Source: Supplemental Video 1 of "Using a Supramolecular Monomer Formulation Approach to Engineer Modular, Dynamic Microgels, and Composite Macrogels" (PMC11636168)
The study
The authors make spherical hydrogel particles (microgels, tens of µm wide) by droplet microfluidics from ureido-pyrimidinone (UPy) monomers held together by non-covalent bonds, vary their composition, and culture normal human dermal fibroblasts (NHDF) with them.

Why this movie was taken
NHDF were seeded in one well with a mixture of two microgel types. Bioinert microgels carry a green fluorescent label and no adhesion peptide. Bioactive microgels carry the integrin-binding peptide UPy-cRGD and are seen only in brightfield, as unlabelled spheres. Cells are unlabelled, also seen only in brightfield. Single panel: green fluorescence over grey brightfield, taken in an incubator at 37 °C (CytoSMART Lux3 FL). The methods state one image every 5 min for 8 h, but the printed clock runs from 0 to about 21.5 h. Scale bar 200 µm. The mixing ratio in this movie is not stated.

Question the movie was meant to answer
How do the fibroblasts behave over time when both microgel types are present, in shape, position and contact with each type?

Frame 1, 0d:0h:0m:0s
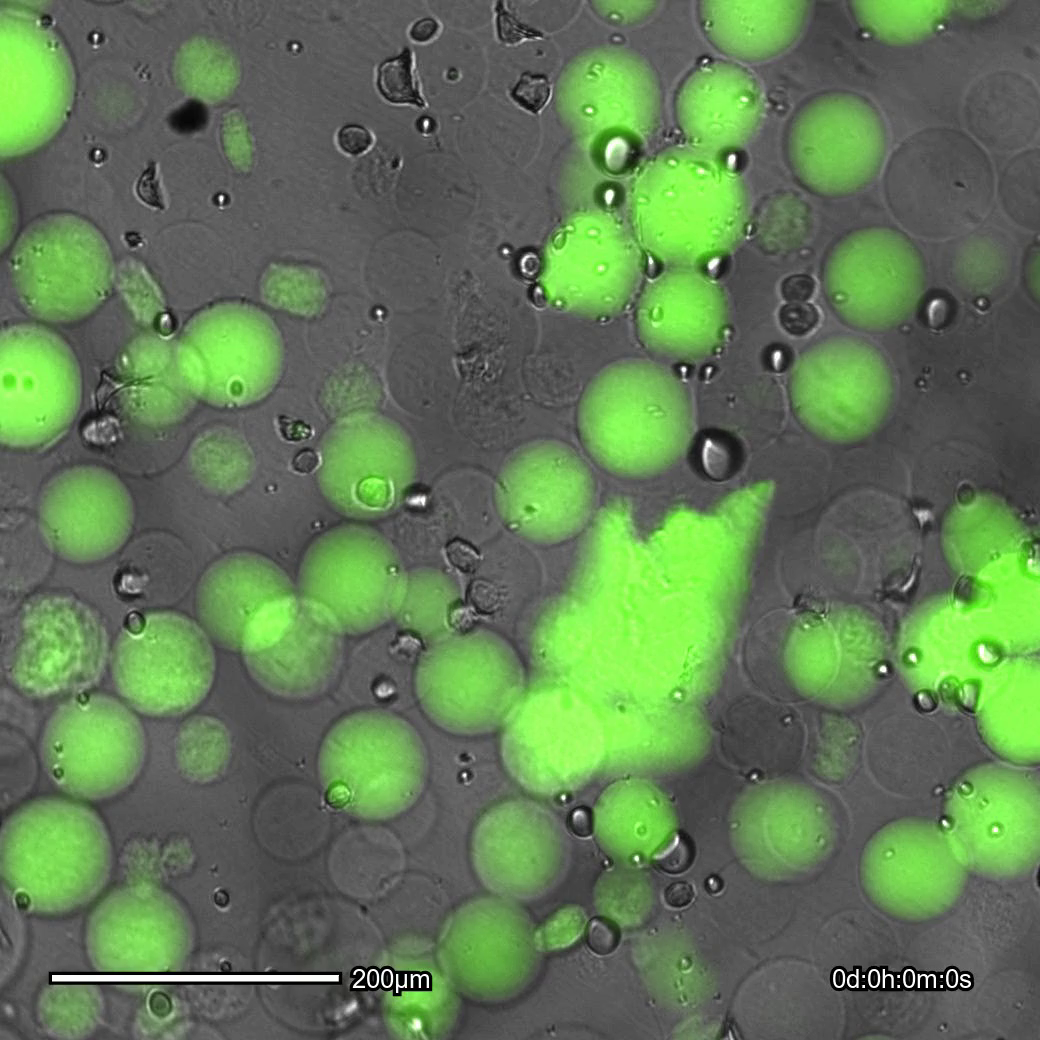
Dermal fibroblasts, freshly dispersed among two kinds of soft UPy particle, are about to reveal which surfaces they can grip. Fibroblasts depend on anchorage: integrins bind RGD-type ligands, cluster into adhesions and couple to actin, letting the cell spread, pull and crawl. The cRGD microgels offer such ligands, whereas the labelled inert microgels differ by lacking them, so spreading and traction should favour the unlabelled spheres. Because UPy monomers associate non-covalently, the ligands may also rearrange under cell pulling, though this movie cannot show that directly.

At clock zero, most recognisable fibroblasts are still compact, roughly 15–25 µm across, as expected of cells recently detached and seeded. A few are already angular or drawn to points, suggesting that attachment has begun, perhaps to the well floor. Labelled inert microgels, mostly about 70 µm wide, lie singly or in small clusters beside a large jagged piece of labelled gel, probably fused or broken material. The cRGD microgels are probably the faint, almost transparent outlines between them. Cells lie over or beside both types, but this overlap in projection does not prove adhesion; settling alone could place them there. Some small refractile bodies may be droplets or debris rather than cells. No cell yet clearly spreads around a microgel.

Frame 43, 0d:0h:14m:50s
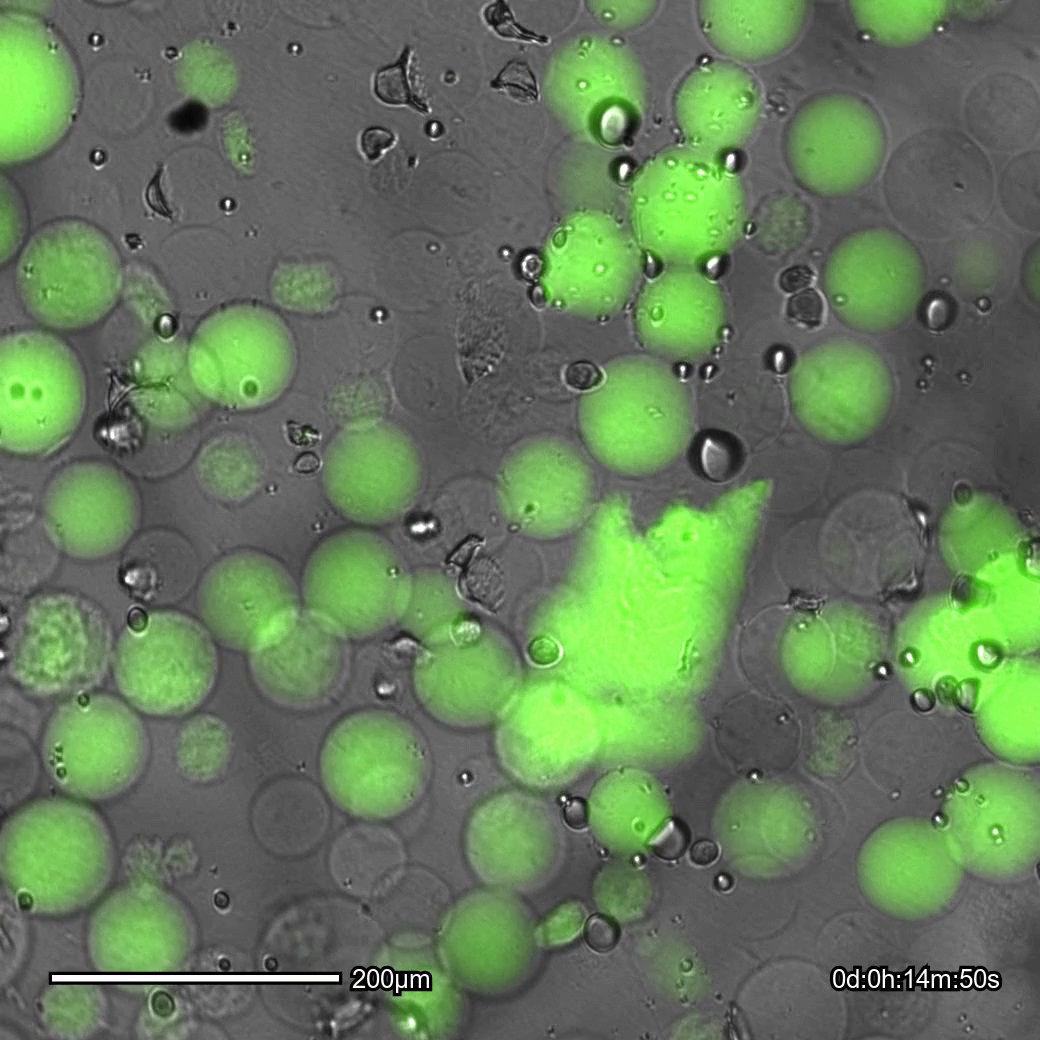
The first cells are spreading, while others have not yet gripped anything. Two round fibroblasts that lay over labelled inert microgels left them, travelling roughly 160–170 µm in the same direction; one now rests beside another inert microgel, the other at the edge of the jagged gel. At about 6–20 µm/min on average between images, this is far faster than fibroblasts crawl, so fluid flow probably carried or rolled them. Their earlier overlap was therefore not firm adhesion.

Elsewhere, actin-driven spreading probably explains why one granular cell among the microgels broadens from about 25 to 35–40 µm, and why several angular cells sharpen or lengthen their tips. A few concave or crescent-shaped cells lie along faint outlines of presumed cRGD microgels, as integrin-mediated gripping would produce. The well floor could still be their support, so a preference for cRGD is suggested but not established.

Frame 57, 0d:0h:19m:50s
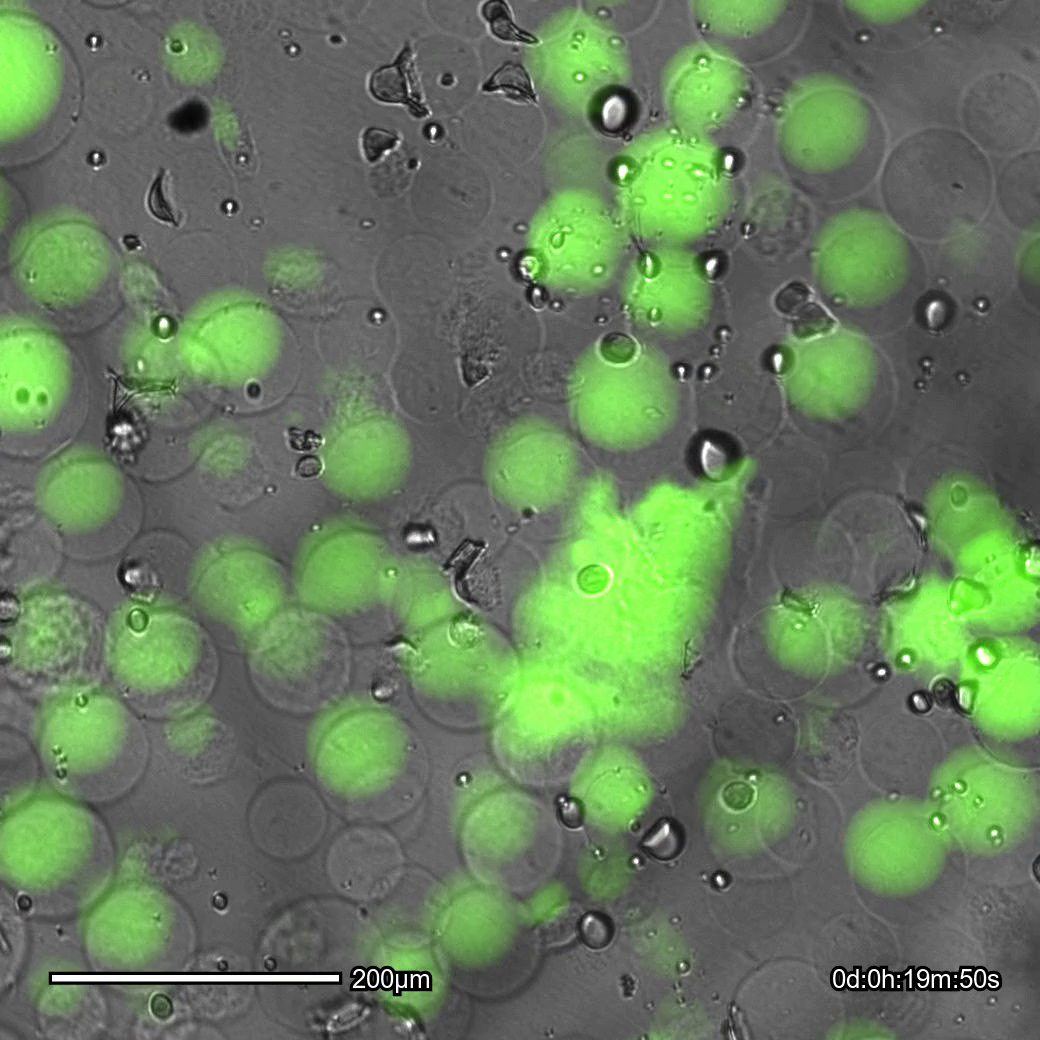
Two populations are separating: fibroblasts that hold their ground and fibroblasts that still have no grip. The round cell at the edge of the jagged inert gel slides about 60 µm across it. The one beside an inert microgel shifts about 30 µm along its margin, and a third appears to move about 45 µm, all in much the same direction. At 6–12 µm/min these moves still suggest drift or rolling, as expected if the inert surface gives integrins little to bind; human fibroblasts on fibronectin-coated surfaces crawl at only about 10–24 µm per hour (PMC5858633).

The angular and crescent-shaped cells, including those curved along faint presumed cRGD outlines, stay within a few µm, so adhesions probably already resist the flow. One angular cell among the microgels elongates, probably by actin-driven protrusion, but most shapes change little. Whether these cells grip cRGD or the floor remains unresolved.

The outlines of the inert microgels stay put, yet their separately captured fluorescence is offset about 17 µm, all one way. The whole layer may therefore have shifted between the two exposures, so contacts must be judged from the outlines.

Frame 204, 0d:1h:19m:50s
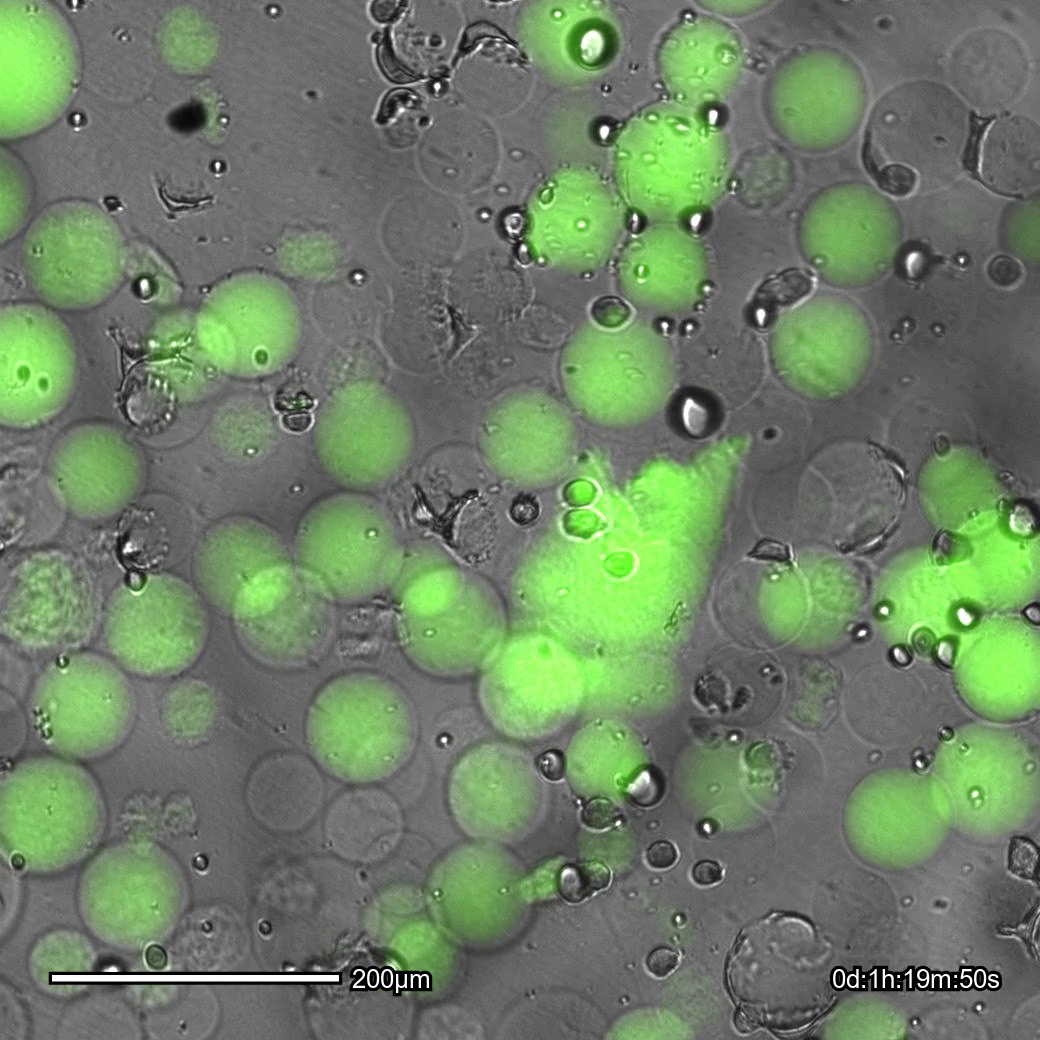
Fibroblasts are now sorting by whether their integrins can engage the material: those touching unlabelled, presumably cRGD, spheres spread and bend around them, while those on inert gel stay round. One cell lies compactly on an unlabelled sphere by about 35 min into the clock and is ragged and broader 10 min later, in keeping with adhesion followed by actin-driven protrusion. In the far upper area, compact cells next to unlabelled spheres become crescents along their margins, one spanning the gap between neighbouring spheres. Another sphere, about 75 µm wide, is almost ringed by cell material.

By contrast, three round cells collect on the jagged inert gel and remain about 20 µm across, although the first has sat near its edge for some 50 min. They shift only slightly, so resting there is not enough to trigger spreading.

Because cell edges follow sphere curvature, attachment to the floor alone now looks less likely. Fluorescence again matches the outlines, making these contacts easier to assign, though depth remains uncertain.

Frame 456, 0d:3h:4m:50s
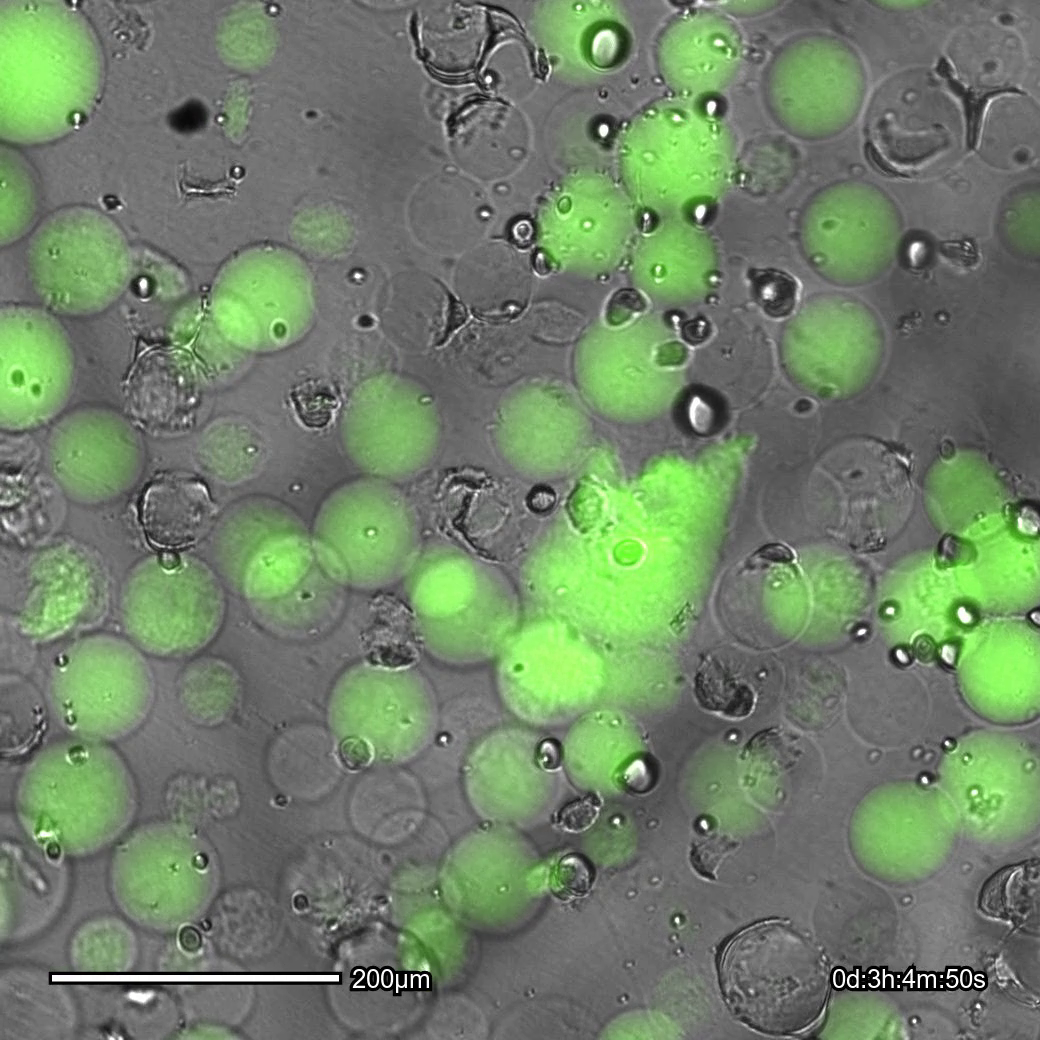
Fibroblasts on the presumed cRGD spheres have gone from first grip to wrapping and bridging. Left of the jagged gel, a partial crescent extends gradually until cell material nearly rings its roughly 55 µm sphere; actin-driven protrusion along curved, integrin-binding gel probably drives this. Elsewhere, angular cells settle into the gaps between unlabelled spheres and sharpen into three-armed bridges with concave edges, the shape expected of a cell anchored at several points and contracting between them.

Other fibroblasts remain compact on or beside inert microgels. On the jagged gel one stays round, while its two neighbours lose their separate outlines and become one irregular patch, perhaps cell–cell clumping. Three loose round cells lower down no longer lie in place as such, though a crescent-shaped cell now sits near one former position.

Microgels left of the jagged gel shift roughly 10–20 µm, while those far right barely move sideways, so stage drift alone cannot explain it. Inert spheres move too, so settling or flow is as plausible as cell traction.

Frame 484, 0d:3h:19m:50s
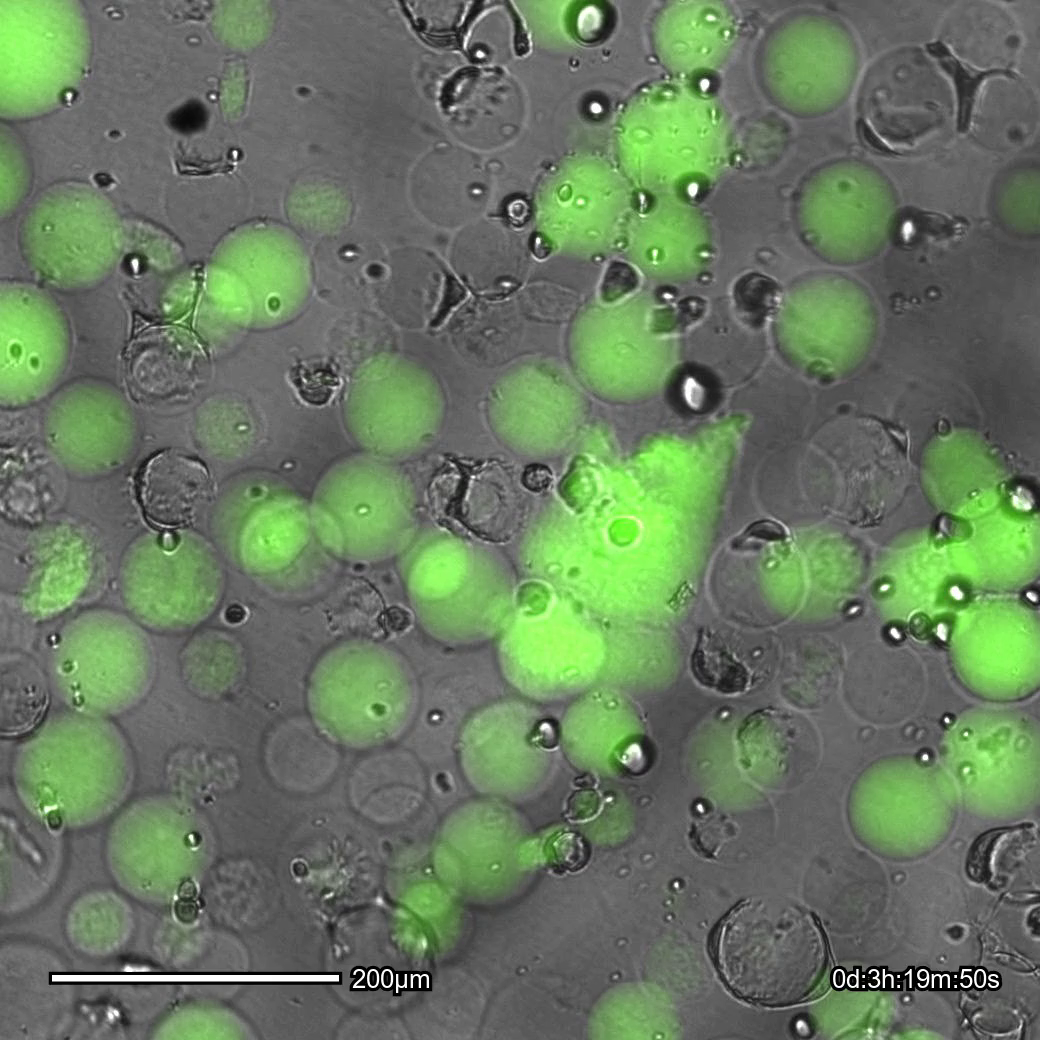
Fibroblasts on the presumed cRGD spheres keep their grip, while at least one cell on inert gel is still loose. A round fibroblast at the margin of a lower inert microgel shifts around it within 5 min; a similar cell then appears on the lower lobe of the jagged inert gel. If it is the same cell, it covered about 150 µm at roughly 10 µm/min, too fast for crawling and again pointing to rolling or flow. The round cell already on the jagged gel remains unspread.

Left of that gel, a fibroblast between two unlabelled spheres changes from a ragged C into a straighter bar with arms along their curved surfaces. Actomyosin tension between adhesions on both would produce this. The wrapped spheres and upper three-armed bridge persist with little change.

Nearly everything shifts about 15 µm together, so that part is not migration. A few inert microgels also move relative to their neighbours, showing that they are not firmly held.

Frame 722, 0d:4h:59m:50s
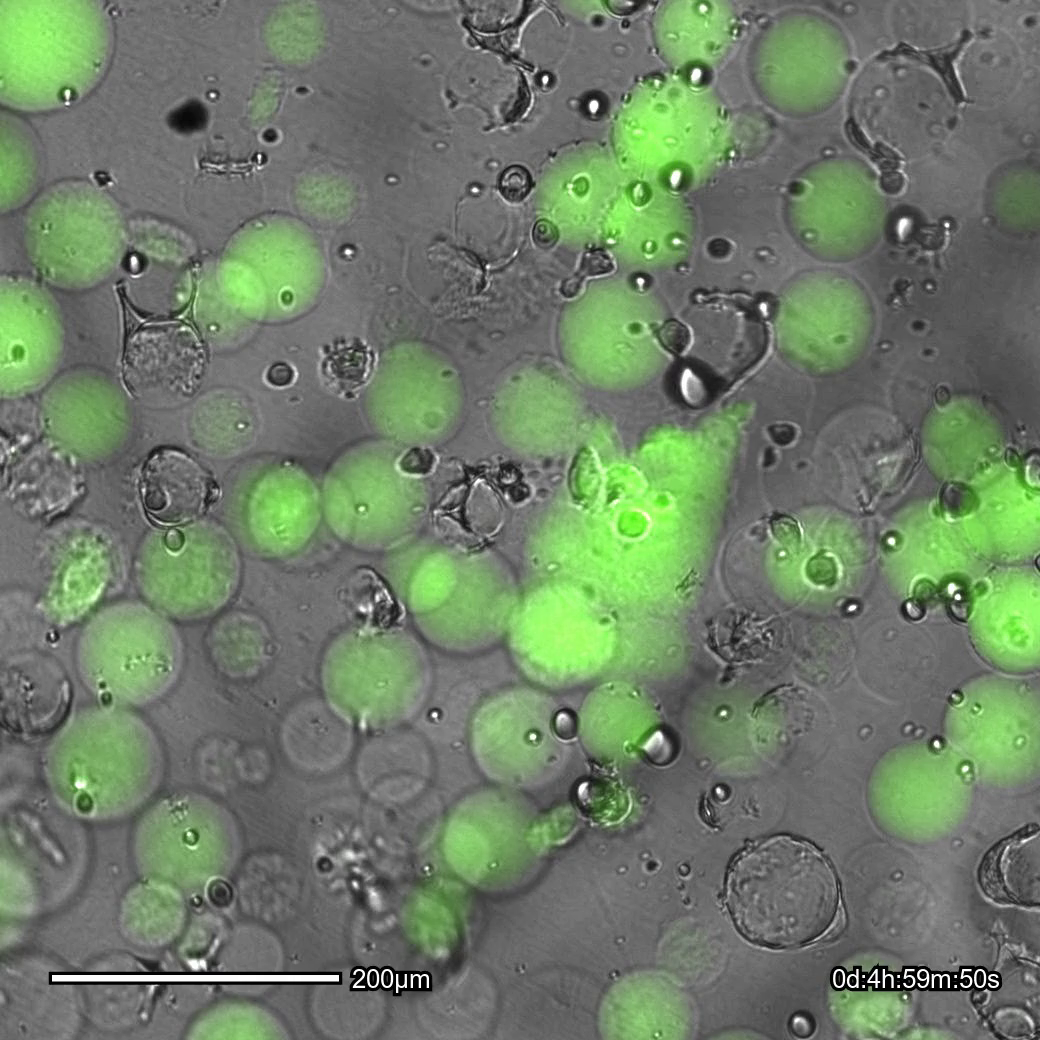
Fibroblasts that have gripped presumed cRGD spheres are now covering them, and at least one probably divides there. On the upper-right sphere a flattened cell draws in from about 4h24 and becomes a smooth ball about 27 µm wide; by 4h59 two smaller bodies lie in its place. Adherent cells are known to dismantle adhesions and round up before division (PMC6122981), so mitosis fits better than lost grip, although no chromosome marker shows it.

Just above the jagged gel, compact cells beside an unlabelled sphere become thin arms around it; its inert neighbours gain no such wrapping. Right of the jagged gel, a dark compact cell opens within about 10 min, by 3h29, into ragged, radiating processes over its sphere, consistent with actin-driven spreading. Centrally, one concave bridge also flattens into a broad fan, while the upper-right bridge persists.

The large sphere at lower right, about 80 µm wide, is now nearly ringed. From about 4h05 it travels roughly 35–40 µm, further than nearby inert microgels. This slow, sustained motion makes cell traction more plausible, although flow or settling could contribute.

On the jagged inert gel one cell stays round while the patch beside it becomes an oval about 40 µm long. Below it, cells clump raggedly over a small inert microgel, perhaps through cell–cell adhesion.

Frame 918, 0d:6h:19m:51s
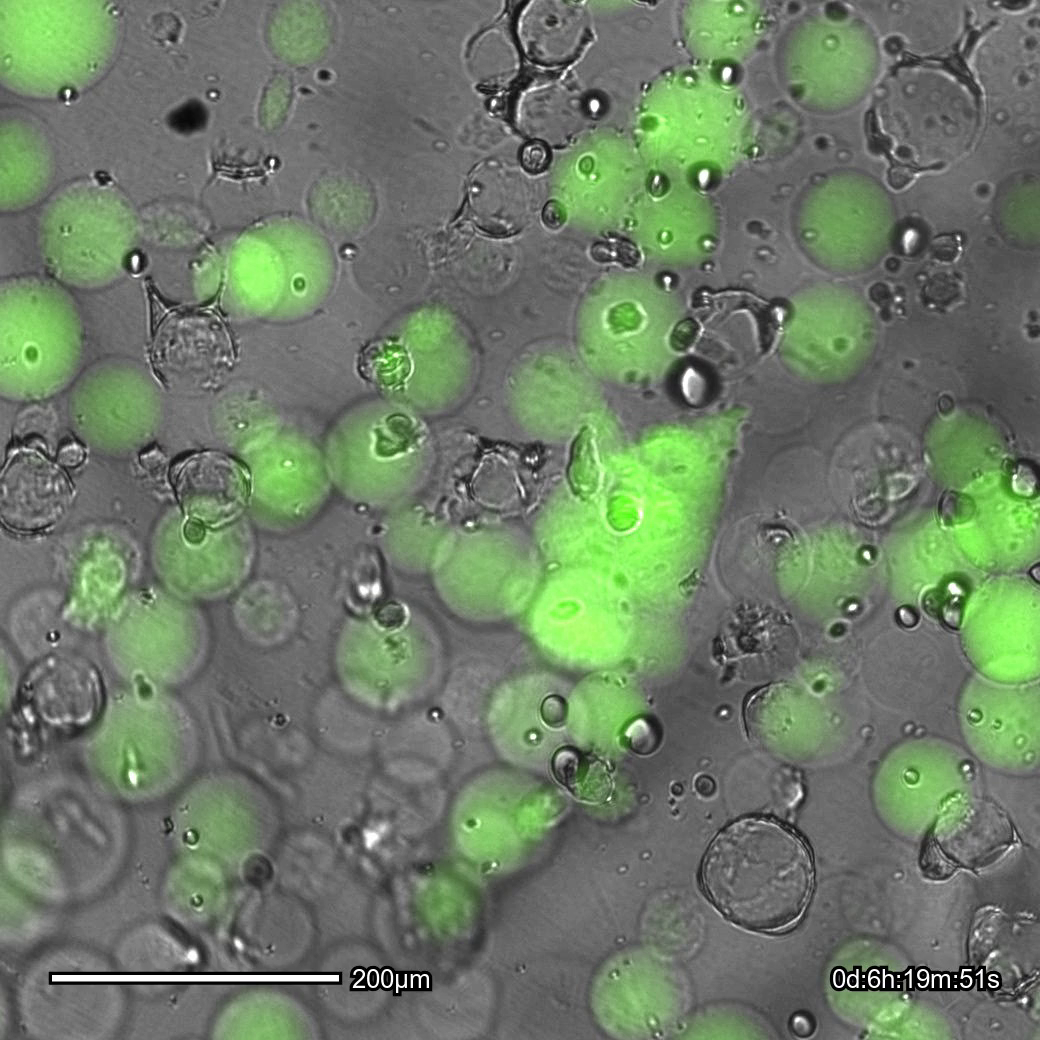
Fibroblasts on the presumed cRGD spheres are moving from partial grip to enclosure, and some now tie neighbouring spheres together. At the top, ragged crescents become arms around two stacked spheres, joined by a dense knot of cell material. At upper right, the two bodies left by the rounded cell re-flatten by about 5h40, as daughters of a division would, and their arcs together with the extending three-armed bridge nearly ring the sphere. Continued actin-driven protrusion along ligand-bearing gel would produce both.

One wrapped sphere enters from the right margin by about 5h50 and meets an inert microgel that barely moves. A compact cell beside the large ringed sphere ends up joining it to a faint neighbour. Cell pulling could gather spheres this way, but many microgels shift 10–25 µm, so flow or settling still contributes.

On inert gel, a round cell that arrived above the jagged gel by 5h15 remains compact an hour later. There are two possible exceptions. The oval cell on the jagged gel's upper-left edge narrows into a spindle, though nearby cRGD gel could anchor it. One crescent also follows a labelled microgel's margin, unless an unlabelled sphere overlaps it.

